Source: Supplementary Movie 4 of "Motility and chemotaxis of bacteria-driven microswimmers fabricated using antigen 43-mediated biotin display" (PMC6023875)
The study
The authors engineer Escherichia coli to display biotin on its surface through the outer membrane protein antigen 43, so that the cells bind streptavidin-coated plastic (PMMA) microparticles. They then study how these cell-particle complexes, called bacteriabots, move in liquid and in chemical gradients.

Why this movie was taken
It belongs to a set comparing bacteriabots with different numbers and arrangements of attached cells. Here two motile wild-type E. coli are attached to one particle, with their long axes not aligned. Cells express GFP (green); the particle, 2.2 µm across according to the matching figure, is red fluorescent. Yellow is where the two colours overlap. It is a single panel of two-colour widefield fluorescence time-lapse, 40x objective, 10 frames per second, with a printed clock running from 0.0 to 13.0 s. Scale bar 4 µm. Flagella are not labelled.

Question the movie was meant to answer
How does a particle carrying two non-aligned bacteria move, in path, speed and orientation?

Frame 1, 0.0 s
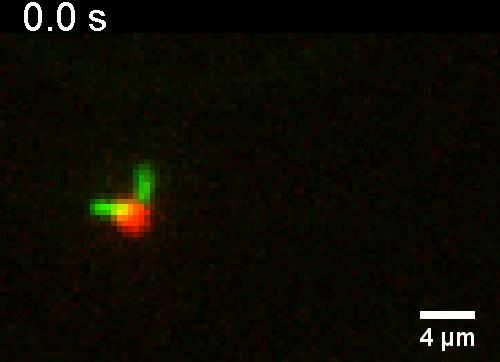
Two GFP-expressing *E. coli* are coupled to one streptavidin-coated plastic particle by biotin displayed on antigen 43, making a small swimmer whose engines are the cells' own flagella. In free *E. coli*, motors driven by the proton motive force turn several helical filaments. Counterclockwise rotation gathers them into a bundle that pushes the cell along its long axis while the body counter-rotates. A switch to clockwise in one or more motors loosens the bundle and causes a tumble. At this scale viscosity dominates, so the complex coasts essentially nowhere, and its motion at each instant reflects the thrust and torque acting then, plus Brownian jostling.

Here the cells stand roughly at right angles, each holding the particle near one end and projecting outward. The inner end of one cell overlaps the particle's signal, so it probably lies over or under it in projection. If both push, their thrusts should add only partly, and any force passing off the centre of drag should turn the complex, predicting a curved or looping path rather than a straight run. The movie tests this. One frame cannot show whether the complex is moving, and with unlabelled flagella I cannot tell whether each cell pushes toward or away from the particle.

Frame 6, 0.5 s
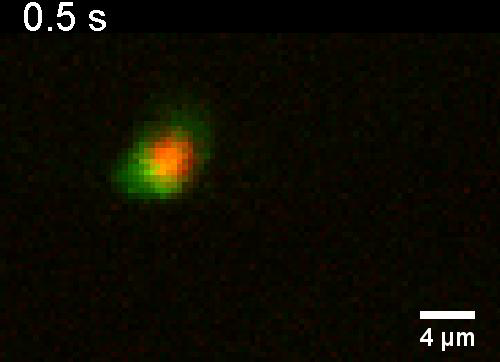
The cells are actively driving the particle: the complex travels about 5 µm net in half a second, roughly 10 µm/s, along a bent path of about 6.6 µm. Diffusion would carry a body this size only about half a micrometre, so flagellar thrust must be acting on it. In the first 0.1 s the whole complex steps about 1.2 µm toward the side carrying the cells; it then reverses and moves away from them before curving round. The cells therefore do not simply trail and push from the start.

The complex is also rotating in three dimensions. The cells shorten in turn, the upright one by 0.1 s and the other by 0.3 s. Between 0.2 and 0.3 s both swing around the particle by about 35–50° in the same sense while staying roughly 100–115° apart, as expected of a rigid pair. The turn is much faster than Brownian rotation, so it probably comes from off-centre thrust plus the counter-torque of spinning bundles. In other work, beads driven by a few E. coli trace helical segments for this kind of reason [PMC5604384]. A tumble in one cell could also contribute.

By 0.4–0.5 s both cells and particle blur, so the complex has probably swum out of the focal plane, and its true speed exceeds the projected value. Push direction remains unresolved.

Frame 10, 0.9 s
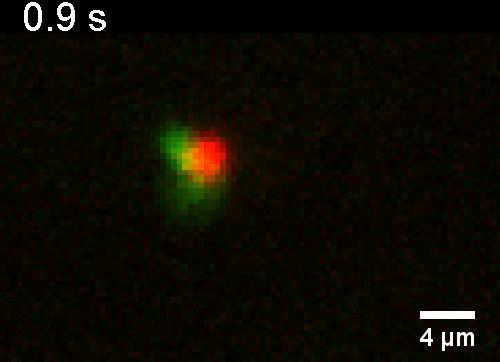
The cells keep driving the particle, but the motion in view is uneven. The particle moves only about half a micrometre per frame until 0.7 s, then about 1.2 and 2.1 µm in the next two, reversing a brief backward drift. A motor slowdown or tumble could explain the lull. However, the complex is blurred then and one cell sharpens at 0.8 s, so much of the motion was probably along the optical axis, as on a helical path.

Rotation is fastest at the end: at 0.8 s the sharp cell is short and bright, as if seen nearly end-on, and the fainter cell lies above the particle. By 0.9 s a cell projects to the upper left and a blurred one lies below. I cannot tell whether the cells traded places or one swung across. Because the particle also swings about the complex's centre, its last step may overstate swimming speed.

In that step the particle leads and both cells trail, the first hint that their flagella push toward it.

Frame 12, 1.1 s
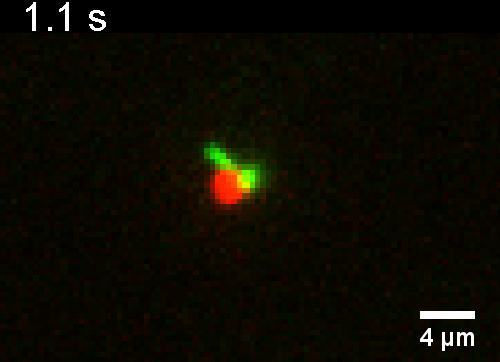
The cells keep the complex moving while turning it sharply: the particle covers about 2.0 µm in the first 0.1 s and 0.8 µm in the next. Its heading bends by roughly 40° between these two steps, after bending about 55° into the first. The cells swing around the particle in the same sense, by about 125–130° in the last 0.1 s if they keep their order, and stay mostly on its trailing side in both steps. This strengthens the idea that they push it, although rotation of the particle about the complex's drag centre also contributes to each step. A swing this large between frames also means that 10 frames per second barely follows the rotation.

The rotation is three-dimensional: at 1.0 s only one cell is sharp, but by 1.1 s both cells and the particle are near focus. One cell now lies long and nearly tangential along the particle's edge, while the other is short and bright, probably tilted. If the long cell pushes along its axis, its thrust misses the particle's centre and would exert a turning torque. A tumble cannot be excluded, and such fast turning leaves the cells' identities uncertain between frames.

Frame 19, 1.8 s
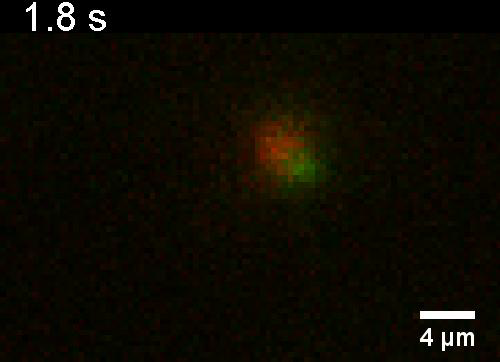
The cells keep rotating and driving the complex, but their motion is again uneven, with bursts separated by near-stops in projection. The particle covers about 4.7 µm net over 0.7 s, roughly 7 µm/s. Nearly all of that is done by 1.6 s, and its position then barely changes.

Up to 1.6 s, the visible cell signal sweeps around the particle in one sense, from its upper flank through the right side to the lower left. It then swings back to the lower right by 1.8 s. A tumble or motor switch in either cell could reverse the torque, but a tilting, precessing complex can also look reversed in projection. Both cells and particle blur from 1.4 s, so swimming along the optical axis could explain the lull as readily as lost thrust.

The pushing hint weakens: between 1.2 and 1.3 s the particle moves toward the side carrying the cells, and they clearly trail only around 1.6 s. Rotation probably contributes much of each short step.

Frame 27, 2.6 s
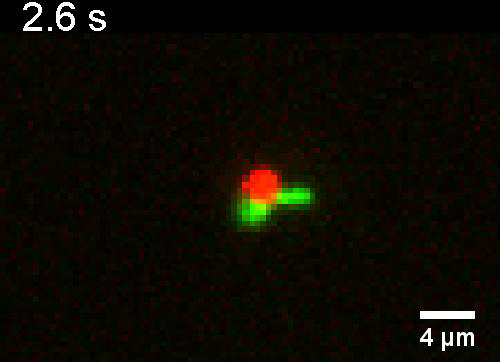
The flagella bring the complex back into the focal plane while its sideways progress slows to about 3 µm net over 0.8 s. One cell sharpens at 2.1 s, before the particle, and the other only at 2.3 s, so the complex is tilted, with the first cell probably leading along the optical axis. That favours axial swimming over lost thrust for the earlier lull.

From 2.1 to 2.3 s the particle drifts toward the side carrying the cells; from 2.5 to 2.6 s it moves away from them. A fixed rule that the cells trail and push therefore does not hold, although rotation contributes to both steps.

Both cells swing one way around the particle by 2.5 s, then back by roughly 40–50° in 0.1 s, while their apparent angle changes and one foreshortens. A rigid, wobbling pair would do this without motor reversal, but a tumble, flexing attachments or rotation undersampled at 10 frames per second remain possible.

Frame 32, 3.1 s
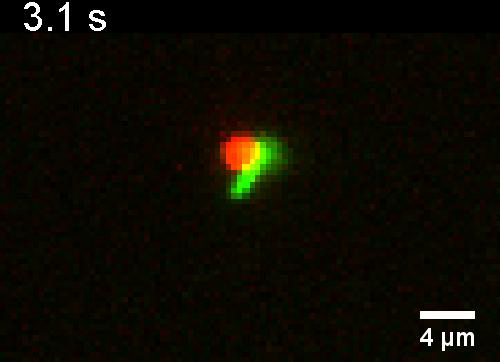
The flagella are now turning the complex more than advancing it, then forward progress returns. From 2.6 to 2.9 s the particle shifts about, with a net gain of only 0.6 µm, then covers about 1.4 and 1.9 µm in the last two steps. Because the particle stays near focus, axial swimming explains this lull less well than the earlier ones. Briefly opposed or weakened thrust, perhaps a tumble in one cell, is a better guess.

The cells exchange depth around the focused particle: the right-hand cell is sharp until 2.8 s, both are visible in an open V at 2.9 s, then the left-hand one is sharp while its partner blurs. This suggests the complex rolls, as counter-torque from spinning bundles would produce, though off-centre thrust could too.

From 2.9 s both cells swing the same way around the particle and mostly trail it as its path bends by roughly 70–80°. That again favours pushing with an off-centre, turning force, but rotation still inflates these steps.

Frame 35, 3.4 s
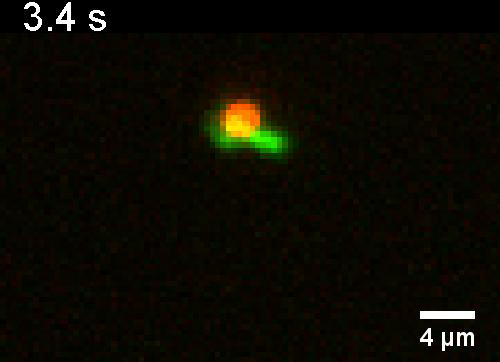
The two cells now push from the same side, and the complex advances more directly: the particle covers about 2.4 µm net in 0.3 s, roughly 8 µm/s, with both cells behind it overall. By 3.2 s the pair has swung back by about 40°, reversing the turn made by 3.1 s and recovering almost the pose it held at 2.9 s, so the complex is rocking rather than turning steadily. Both cells then lie in focus, splayed on the particle's two rear flanks. In that geometry the sideways parts of their thrusts would partly cancel and the shared part would add, so this is the clearest support yet for pushing.

Progress is still uneven, about 1.1, 0.4 and 1.6 µm per step. During the slow step the left-hand cell blurs and overlaps the particle while its partner stays sharp, the reverse of their focus at 3.1 s. This strengthens the case for roll about the travel direction. The right-hand cell's angle also rocks by about 20° and returns, so wobble probably adds to or subtracts from each step, without needing a tumble.

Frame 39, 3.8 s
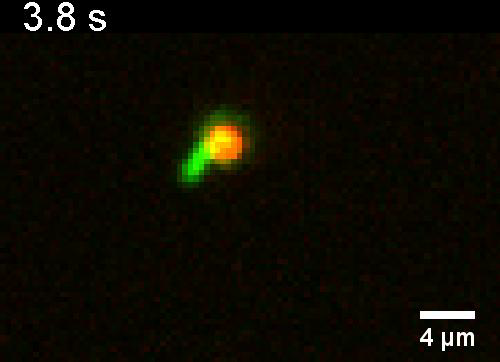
The cells now turn the complex more than they advance it, and its travel roughly reverses. After edging about 0.5 µm along its previous course, the particle steps back about 1.1 µm, nearly stalls until 3.7 s, then moves about 1.7 µm, for a net 2.1 µm in 0.4 s (about 5 µm/s). Meanwhile the sharper cell appears to swing roughly 100° around the particle, mostly by 3.6 s, and its partner shifts the same way, suggesting rotation of the whole complex.

The shared-side arrangement does not last: by 3.6 s the cells flank nearly opposite sides of the particle in projection, about 135° apart. If both push inward there, their thrusts would partly cancel, fitting the stall, while off-centre force could sustain turning. In the last step the sharp cell leads and its blurred partner seems to lie behind. The partner may be pushing harder, but tilt, rotation about the drag centre or a tumble could also explain this. The joint push inferred at 3.4 s was therefore brief.

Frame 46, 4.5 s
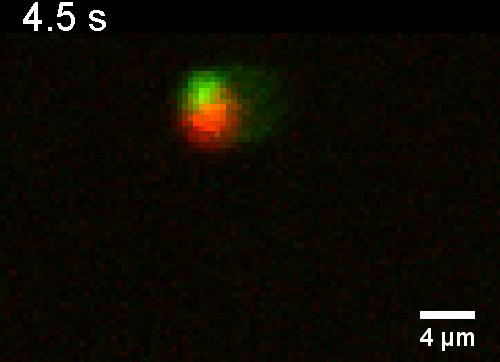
The two cells spend the first 0.4 s turning the complex almost in place, then drive it forward and out of focus. Until 4.2 s the particle shifts only a few tenths of a micrometre. To 4.0 s it stays sharp and one cell keeps projecting from the same flank, while its blurred partner sweeps from above the particle to the side opposite that cell. This looks like roll roughly about the sharp cell's axis, probably from bundle counter-torque plus the partner's off-axis thrust. Opposed thrusts could explain the stall.

By 4.2 s one cell is compact and bright, as if nearly end-on. At 4.3 s both splay across the rear of the particle, which has jumped about 2 µm away from them, again fitting joint pushing. This posture is also brief: by 4.4 s the complex is strongly tilted, with one cell far more blurred than the other. The particle steps sideways, then partly back toward the cells at 4.5 s. Rotation probably shapes these steps, giving only about 2 µm net in 0.7 s, although axial swimming is hidden. A tumble remains possible.

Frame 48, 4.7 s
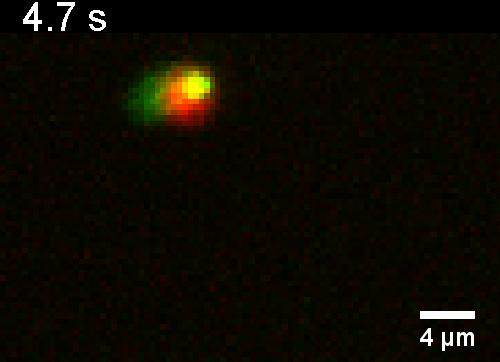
The cells now drive the complex along while tipping it so that they exchange depths. The particle covers about 1.0 and then 1.4 µm, a net 2.1 µm in 0.2 s (roughly 10 µm/s). The cell signal shifts the same way overall, so this is probably real travel rather than only the particle swinging about the drag centre.

The left-hand cell goes from sharp to blurred, while its partner goes from barely visible to compact and bright over the particle's edge, probably nearly end-on. At 4.6 s both lie at similar focus on the two upper flanks. Both also seem to swing the same way around the particle. A rigid pair rolling and yawing together would do this, driven by bundle counter-torque and off-centre thrust, with no tumble required.

The first step carries the particle toward the cells; in the second, the blurred cell leads and the compact one partly trails. The trailing cell may dominate thrust, but with much of its length hidden along the optical axis, push direction stays unresolved.

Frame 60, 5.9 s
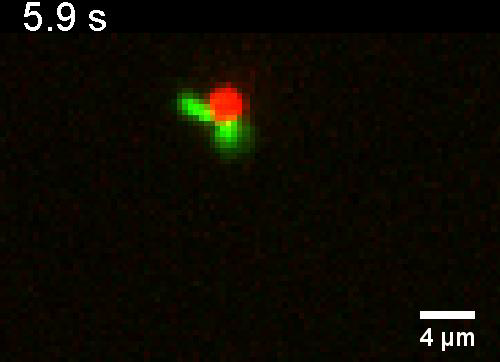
The flagella are rolling and turning the complex more than advancing it. The particle zigzags roughly 1.2–2 µm every 0.2 s but gains only about 3 µm in 1.2 s, roughly 2.5 µm/s net. Until 5.2 s it is out of focus and gains almost nothing, so some travel is probably hidden along the optical axis; most of the net gain comes after 5.6 s.

Two kinds of rotation alternate once focus returns. From 5.3 to 5.5 s one cell keeps projecting from the particle's left flank while its partner passes from above, across the particle, to below: about half a roll in 0.2 s. From 5.5 to 5.7 s both cells instead swing around the particle in the same sense, by about 60–70° in all, keeping roughly 95–110° apart and both sharp from 5.6 s. That looks like an in-plane turn, which would leave the former lower cell at the left and the former left cell on top. By 5.9 s the upper cell has crossed the particle to lie below, another half-roll. Rolling at about 2.5 turns per second is therefore plausible in short episodes, but not continuously about one cell's axis. Bundle counter-torque and off-centre thrust could supply both motions. Until 5.7 s the particle mostly shifts opposite to the partner or upper cell, as expected if it swings about the drag centre.

The left-hand cell trails the late rightward drift, favouring pushing along the roll axis. The steady angle between the cells supports rigid attachment. No tumble is needed.

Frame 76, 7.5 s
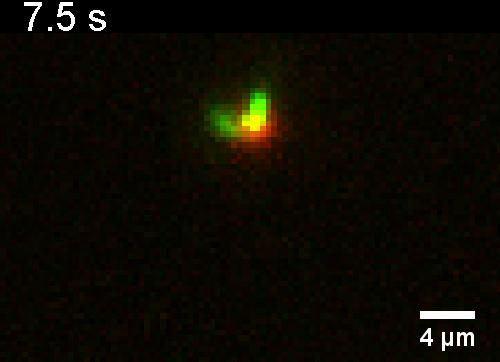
The cells first spend their thrust mainly on turning the complex, then produce a burst of travel. The particle ends only about 1 µm from its start by 7.2 s, then covers roughly 3.4 µm in 0.3 s (about 11 µm/s in projection).

From 6.2 to 7.0 s one cell mostly projects from the right flank, while its partner appears above, nearly end-on over the particle, below and above again. The particle drifts about 1.3 µm away from the persistent cell, modest support for pushing. From 6.6 to 7.2 s it nearly stalls, with steps of only about 0.2–0.6 µm, close to Brownian size. Because the particle and, by 6.9 s, both cells are in focus, axial swimming does not readily explain this; weakened or opposed thrust, perhaps a tumble, is likelier.

Within that stall, between 7.0 and 7.1 s, both cells jump around the particle by about 70–75° in the same sense, staying sharp and about 105–110° apart, while the particle moves under 0.4 µm. An in-plane turn fits and strengthens the case for rigid attachment; a half-turn flip about the upright direction would look the same but needs more than twice the rotation in 0.1 s.

During the burst the particle moves away from the left-hand cell, with both cells behind it overall at 7.5 s. Joint pushing is likely, perhaps as rotation brought their thrusts into a favourable orientation. Recovery from a tumble is possible, and renewed blur suggests axial motion too.

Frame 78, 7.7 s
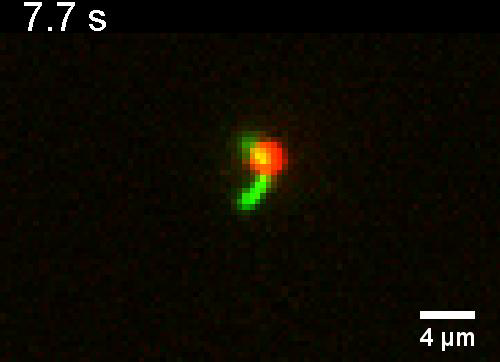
The complex keeps travelling fast while rotating, so the burst continues. The particle covers about 1.8 µm and then 1.2 µm, a net 2.5 µm in 0.2 s (roughly 12 µm/s in projection). Both cells shift broadly the same way as the particle, so flagellar thrust is probably moving the whole complex, not merely swinging the particle about its drag centre.

By 7.6 s the particle is back in focus, with one sharp cell below it and a blurred partner on its upper left. Either the formerly upper cell flipped beneath by rolling about the left-hand cell, or the pair turned 60–80° in the plane while exchanging depths. By 7.7 s the sharp cell appears longer as it tilts toward the focal plane.

The particle first moves away from the blurred cell, then toward the sharp one, which now leads. The blurred cell may supply most of the thrust, so the joint pushing inferred at 7.5 s does not explain the whole burst. A tumble is not required.

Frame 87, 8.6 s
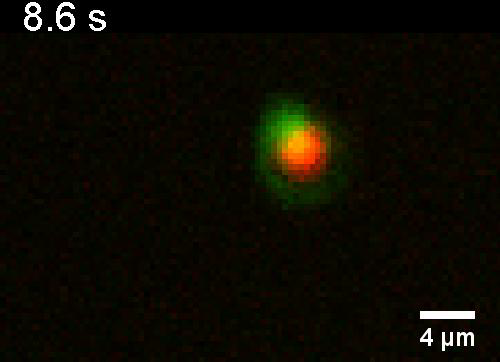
The burst ends in projection as the cells roll the complex and carry it out of the focal plane: the particle gains only about 2.6 µm in 0.9 s, or 3 µm/s net. It drifts mainly rightward until 8.0 s, doubles back by about 0.8 µm at 8.2 s, then heads right again at about 5 µm/s, so the interruption lasts only a few tenths of a second.

The cells first exchange depths. One appears compact over the particle at 7.8 s and stands sharp at its upper-left edge by 8.0 s, while the blurred lower-left cell trails the particle's advance. They lie roughly 100° apart, again consistent with rigid coupling.

From 8.1 s the cells blur, then the whole complex, so axial swimming could account for the slowdown, although a tumble remains possible. The cells look more defocused than the particle, so both may lie farther from the focal plane and lead the departure, which would argue against simple pushing. Later, the left cell tightens and swings to the upper left, showing that rotation continues.

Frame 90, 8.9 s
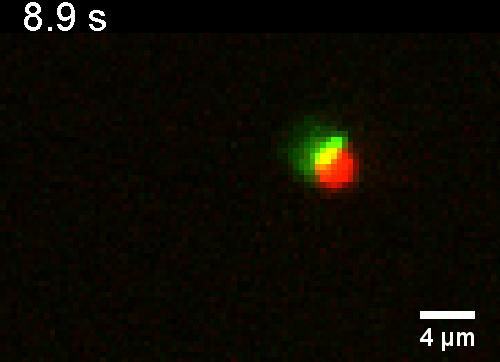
The flagella bring the complex back into focus and restore steady projected travel, so the slowdown before 8.6 s did not require a lasting loss of thrust. The particle covers about 2.7 µm in 0.3 s (roughly 9 µm/s), in steps of 0.9, 0.7 and 1.1 µm along a gently curving course away from the upper-left cell. That favours pushing, although the partner is too defocused to place before 8.9 s.

The upper-left cell is sharp by 8.8 s while its partner still forms a broad halo around the particle. If the partner remains on the far side, it trails the axial return, which also fits pushing and weakens the 8.6 s hint against it.

By 8.9 s a sharp cell lies across the particle's rear edge, nearly perpendicular to travel, with a blurred cell behind. Either they exchanged depths or the partner swung round, so rolling continues. The crosswise cell probably adds mainly sideways force and torque, leaving the blurred cell as the likelier forward driver.

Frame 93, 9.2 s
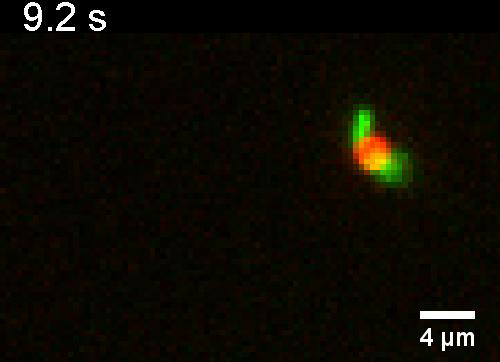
The flagella keep the complex travelling at roughly 9 µm/s (about 2.8 µm net in 0.3 s) while rolling it rapidly, so the path zigzags. The particle steps about 1 µm down to the right, then 1.5 µm up to the right, then 1.5 µm mainly rightward.

Until 9.1 s one cell stays sharp along the particle's upper edge while its blurred partner lies to the left. In the next 0.1 s the blurred signal moves to the lower right, and the sharp cell turns more upright by about 45°. Diffuse GFP over the particle at 9.1 s suggests the partner was already swinging across it, so the complex probably rolled around the sharp cell. Exchanged identities remain possible.

Both cells trail the first step, but the blurred cell leads the last, so its suggested role as forward driver at 8.9 s did not persist. If rotation alone carried that cell rightward, the particle should recoil left; it advances right instead, indicating real propulsion. A tumble is not required.

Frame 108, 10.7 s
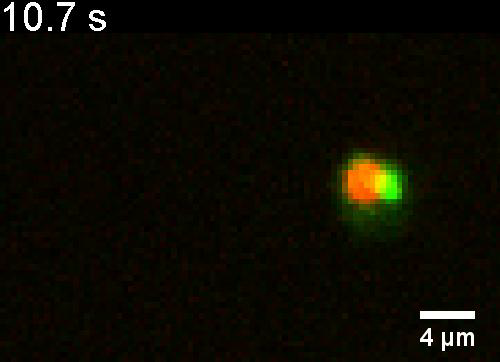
The flagella drive the complex mostly in depth and rotation for over a second, then produce a sideways burst. The particle ends only about 1 µm from its start by 10.4 s, then covers roughly 2.7 µm in 0.3 s (about 9 µm/s). Everything is strongly defocused at 9.7 s, so axial swimming out and back could explain the lull without lost thrust, although a tumble remains possible.

At 9.4 s one cell stays sharper than the departing particle, so it probably trails, fitting pushing. On the return, however, one cell sharpens before the particle and probably leads, while its partner is almost lost to defocus. If that partner lies behind, it may be supplying the push.

At 10.4 s both cells are in focus at about 90°, close to their opening pose, which supports rigid attachment. The particle then moves directly away from the upright cell, again favouring pushing. By 10.7 s one cell is compact at the right edge and its partner a diffuse halo, so the complex has rolled again.

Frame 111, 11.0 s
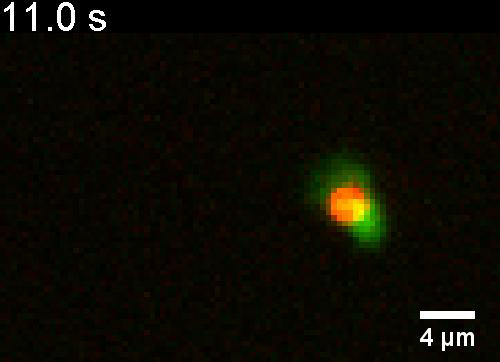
The flagella keep driving the complex while turning it in one sense, so its travel bends into a tight arc. The particle covers about 1.2, 0.7 and 0.7 µm per step, a net 2.0 µm in 0.3 s (roughly 7 µm/s), as its heading turns from downward to leftward.

Both cells swing the same way as the path, but unequally in projection. The sharper cell, which lengthens at 10.8 s as it tilts toward the focal plane, turns only about 50° around the particle. Its blurred partner sweeps from below, past the left, to the upper left. A rigid pair rolling about an axis near the sharper cell while also yawing would do this, probably through bundle counter-torque plus off-centre thrust, with no tumble required.

The first step goes toward the blurred side. In the last two, the sharper cell mostly trails and the blurred one leads, so the sharper cell probably pushes, although the partner's depth leaves its contribution unresolved.

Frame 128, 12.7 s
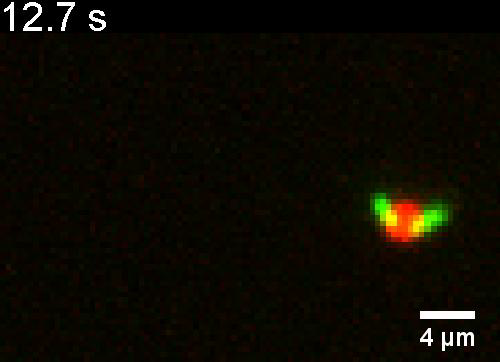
The flagella spend more than a second turning the complex and shifting it in depth before thrust again becomes sustained travel. The particle ends only about 1 µm from its start by 12.4 s, although it wanders over about 8 µm of path, then covers roughly 3.4 µm in 0.3 s (about 11 µm/s).

The wandering is not all stall. After stepping about 1 µm left by 11.1 s, the particle moves about 1.8 µm right and down by 11.5 s. From 11.3 s, when the cells form a V at its left, this rightward motion is broadly the one joint pushing would give. It then slips back about 0.8 µm at 11.6 s toward the left-hand cell, as the pair turns and one cell foreshortens. The true lull comes next: from 11.6 to 12.2 s the steps are only about 0.1–0.45 µm, close to Brownian size. The particle dims from 11.8 s, so axial swimming may hide some travel, but weakened or opposed thrust, perhaps a tumble, could contribute. The cells exchange focus in this period too, so roll continues.

By 12.4 s one cell trails at the left while its partner is nearly end-on. By 12.7 s both lie in focus in a V, roughly 90–100° between their long axes, compatible with rigid attachment. The burst goes away from the left-hand cell, which probably dominates the push; its partner, now leading, probably adds mainly sideways force and torque.

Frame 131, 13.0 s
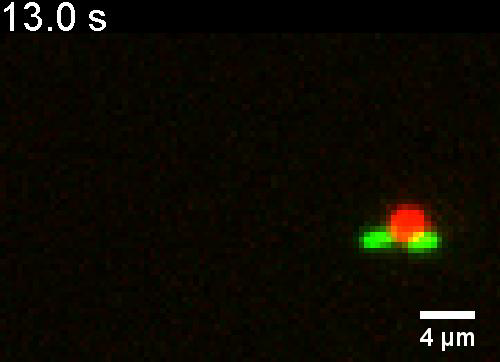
The flagella end the movie turning the complex more than advancing it: the particle gains only about 0.4 µm net in 0.3 s, so the 12.7 s burst was brief. It moves about 2 µm down to the left, shifts about 0.5 µm, then moves about 1.8 µm back right. Both cells shift sideways with it, so swinging about the drag centre cannot explain it all.

The cells pass from the particle's upper flanks to its lower ones while one appears to stay on each side, probably by rolling about a left-right axis. That roll alone would not reverse sideways thrust, so the balance between the cells may have changed, perhaps through a tumble; an unseen swap of cells remains possible. Their long axes now look nearly end to end, although the cells sit about 120° apart around the particle. Projection of a tilted rigid V could produce this, but flexing attachments are not excluded.

Overall, non-aligned propulsion produces a tortuous path, with bursts that reach about 16 µm/s in projection over 0.3 s, lulls close to Brownian motion, and repeated three-dimensional reorientation. Neither cell has a fixed leading or trailing role.

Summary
Two *E. coli* propel a plastic particle with their own flagella, held to it by biotin–streptavidin bonds. Viscosity stops coasting, so the complex's motion reflects the instantaneous sum of both cells' thrusts and torques, plus Brownian jostling. The cells began roughly perpendicular (0.0 s) and drove the particle about 5 µm in the first 0.5 s. After that, bursts alternated with lulls. Over 0.3 s the projected speed was typically about 5 µm/s, but reached about 16 µm/s at 0.7–1.0 and 7.3–7.6 s and about 9–11 µm/s at 8.6–9.2, 10.4–10.7 and 12.4–12.7 s. It fell close to Brownian motion at 3.8–4.2, 6.6–7.2 and 11.6–12.2 s. The cells repeatedly exchanged focus and swung around the particle, so the complex rolled and yawed in three dimensions, probably through off-centre thrust and the counter-torque of spinning bundles. It also left the focal plane repeatedly, which hides some travel. The particle became an enlarged bright disc around 0.5–1.0, 4.2–5.3 and 8.1–8.8 s but a dim smear around 1.4–2.2, 9.4–10.2 and 11.8–12.2 s, so it probably swam to opposite sides of that plane. It covered at least 110 µm of projected path, partly rotation and jostling, but ended about 20 µm from its start after 13 s, or 1.5 µm/s net.

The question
The movie answers this partly. The path is clearly tortuous: the particle went right, doubled back up and left by about 5 s, then worked down and right to 13.0 s, with step direction largely forgotten within 0.2 s. Speed is uneven, with bursts up to ten times net progress. Orientation is never held for long: the cells lie below and beside the particle at 2.6 s, behind it at 8.9 s and nearly end to end beneath it at 13.0 s. Push direction remains unresolved: the cells lie on the particle's trailing side only slightly more often than not, a lean that chance could give. In the companion movie of one cell on one particle the cell mostly leads, so a leading cell need not be idle or opposing.

The companion single-cell and aligned-pair complexes keep much straighter paths over 6.5–7.4 s (net displacement about 0.6 of path length, against about 0.2–0.3 here over 6.5 s) and are faster over 0.3 s (about 17 and 7.5 µm/s typically, against 5.4). That fits a cost of misalignment, but each is one complex. Flagella are unlabelled, depth is unmeasured, and 10 frames per second may undersample rotation. In other work, beads driven by a few *E. coli* trace helical segments broken by abrupt reorientations attributed to tumbles [PMC5604384]; no clear helix is resolved here.

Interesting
1. In two short episodes (5.3–5.5 and 5.7–5.9 s) one cell kept its side while its partner crossed the particle, half a roll in 0.2 s. Between them the pair turned together in the plane. One cell may set a roll axis only briefly. Confidence is moderate for roll, low for rate. Fast three-dimensional tracking could test it.

2. The complex nearly stalled in focus at 3.8–4.2 and 6.6–7.2 s, and during the second stall both cells jumped about 70–75° around the particle in 0.1 s. One cell may have tumbled, or the thrusts may have opposed each other while their torque persisted. Confidence in tumbling is low. Labelled flagella, or smooth-swimming *cheY* mutants that cannot tumble, would separate these: stalls persisting in mutants would implicate geometry.

3. The apparent angle between cells around the particle was usually about 85–115° when both were resolved, but widened to about 135–155° at 3.6, 9.2, 11.1 and 12.8 s, and their long axes looked nearly end to end at 13.0 s. Projection of a rigid V could explain this, or the antigen 43–biotin–streptavidin attachment may let cells pivot. Rigidity is likelier, with moderate confidence. Three-dimensional reconstruction of both cell axes over time would show whether the true angle changes, and repeating it with paralysed-flagella cells would show whether propulsion causes flexing.

